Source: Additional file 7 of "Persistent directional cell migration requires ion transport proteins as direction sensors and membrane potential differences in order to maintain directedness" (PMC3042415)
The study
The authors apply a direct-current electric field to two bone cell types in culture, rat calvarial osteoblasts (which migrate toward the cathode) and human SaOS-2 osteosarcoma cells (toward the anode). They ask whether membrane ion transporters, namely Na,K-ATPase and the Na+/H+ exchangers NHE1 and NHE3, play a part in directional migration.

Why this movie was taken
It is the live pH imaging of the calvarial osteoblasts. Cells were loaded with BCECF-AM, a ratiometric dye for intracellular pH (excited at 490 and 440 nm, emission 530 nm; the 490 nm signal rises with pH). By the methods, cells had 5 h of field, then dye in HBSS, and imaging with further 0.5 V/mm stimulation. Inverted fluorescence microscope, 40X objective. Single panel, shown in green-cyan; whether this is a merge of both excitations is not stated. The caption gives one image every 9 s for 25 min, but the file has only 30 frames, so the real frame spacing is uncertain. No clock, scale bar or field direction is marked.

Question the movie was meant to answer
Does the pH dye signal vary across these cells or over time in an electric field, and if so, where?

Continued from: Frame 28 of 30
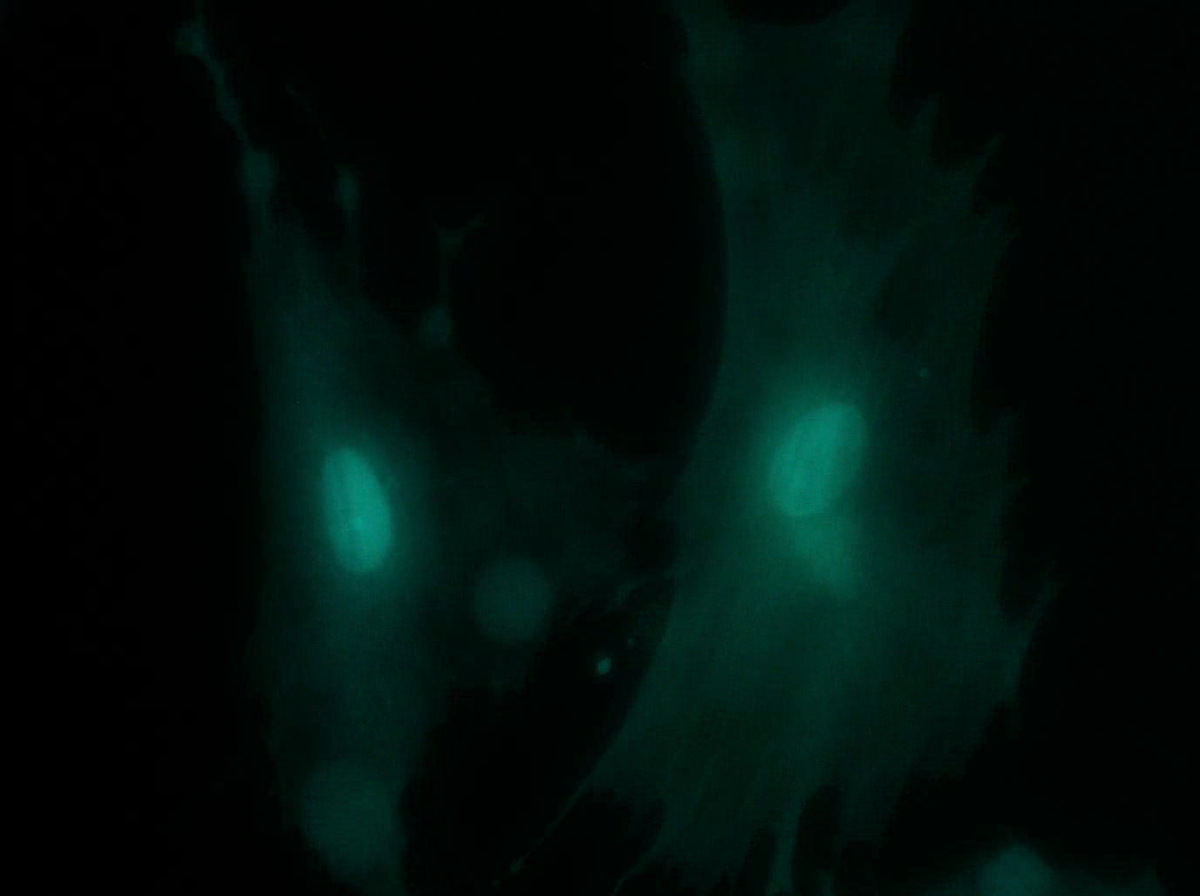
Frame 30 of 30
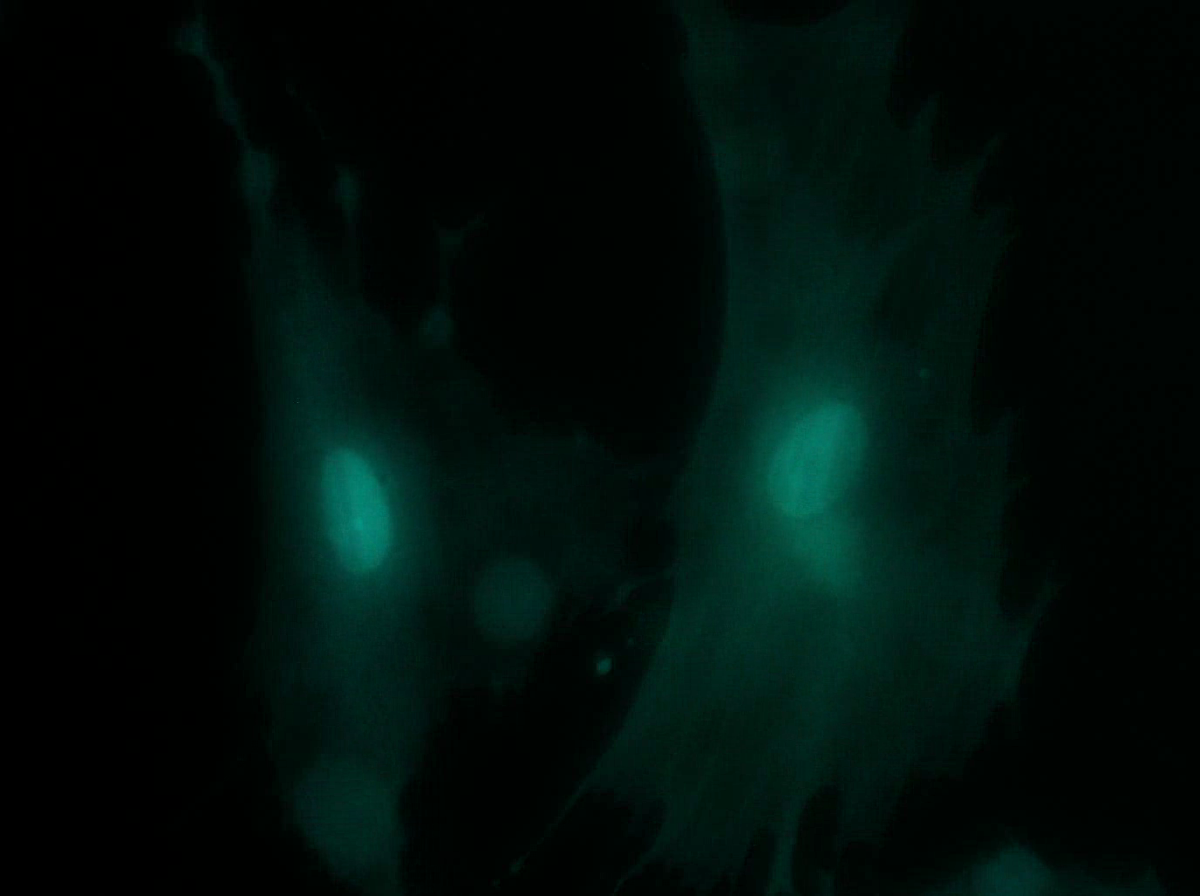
The osteoblasts change little over these last frames, so they end the recording in the quiet state reached earlier, neither clearly recovering nor breaking down. The slimmer cell's two large blebs stay swollen and unretracted, while the small bleb where its sheet faces the neighbour disappears and the third cell's bleb dims further. No new blebs are evident, so the cortex and membrane have apparently stopped failing at new sites, but the cells show no sign of pulling the large blebs back in.

Both cells still hold BCECF in nucleus and cytoplasm and keep their adhesion tips, so they are probably injured but not grossly permeable. Neither has migrated.

Over the whole movie, dye signal fell to roughly 40% of its start throughout each cell, quickly and then slowly. The broader cell alone interrupted that fall, around frames 15 to 18 as it lost blebs, which is the clearest hint of a pH change here. Bleaching, leakage or acidification could each contribute to the rest. Without the ratio or field direction, this movie neither demonstrates nor excludes a field-polarized pH.

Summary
Osteoblasts balance metabolic acid by exporting protons through NHE1, driven by the sodium gradient that Na,K-ATPase maintains. Trapped BCECF reports the resulting pH, but also dye amount and cell thickness. Frame spacing is uncertain: 30 frames span about 4.4 minutes at 9 s each, or 25 minutes at roughly 50 s each.

Dye signal fell throughout both main cells, to about two thirds by frame 8 and roughly 40% by frame 30. The broader cell began to bleb by frames 3 to 4, soon on opposite margins; by frames 12 to 16 the slimmer cell and a third cell blebbed too. Blebs swelled without the retraction expected of a repaired cortex, which in other cells takes 1 to 2 minutes (PMC4632591). On the broader cell two blebs fused and a third was lost between frames 14 and 15, and the fused one vanished between 16 and 17. Around this time the cell's dye signal nearly stopped falling, while the other cells kept dimming. Its remaining blebs blurred and faded, but the slimmer cell's two large blebs kept swelling. Adhesion tips held, and no cell migrated. A shared stress, probably light damage, fits the blebbing best.

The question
The movie answers this partly. Dye signal varies across each cell: it is highest over the nucleus, extends beside it in the broader cell, and is weak in the lamellae (frames 1, 8 and 30). The broader cell is also brighter beside its nucleus toward the concave edge than toward the scalloped edge, by about a third at frame 1 and by half or more at frame 30. Thickness and dye accumulation could explain most of this pattern. Over time, signal falls on all sides; bleaching, leakage and acidification remain indistinguishable. The exception is the pause in the broader cell at frames 15 to 18, which shared bleaching cannot explain and which could be a transient, nearly cell-wide pH rise linked to bleb loss rather than to field direction. Blebs create local bright spots (frame 16), which are not evidence of alkaline pH. Without the 490/440 ratio, the field direction and a no-field control, the movie neither shows nor excludes a pH gradient or a field effect.

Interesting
1. The broader cell's signal holds almost level from frames 15 to 17, with its upper arm about a frame later, leaving it 7 to 9% brighter relative to its neighbour. I am confident of the pause, less of its cause: medium entering a breach, faster proton export or dye dequenching. Test: record the ratio with a pH-insensitive dye in the same cell while rupturing single blebs, at different medium pH and with NHE1 blocked.

2. Blebs meet different fates. The bleb in the slimmer cell's sheet nearly doubles in diameter from frames 16 to 24 while hardly dimming, so cytoplasm probably still feeds it; those on the broader cell burst, or spread and fade. This could mean failed cortical repair, with membrane integrity deciding the outcome. Test: image actin, myosin and membrane in three dimensions, varying light dose, with and without field.

3. Nuclei stay sharply brighter than the surrounding cytoplasm and show lengthwise darker streaks once out of saturation (frames 8 to 30). The brightness could reflect dye binding, thickness or higher nuclear pH; the streaks could be envelope folds beneath tense actin cables. The pattern is clear, its meaning uncertain. Test: calibrate the ratio with nigericin and label lamin and actin.

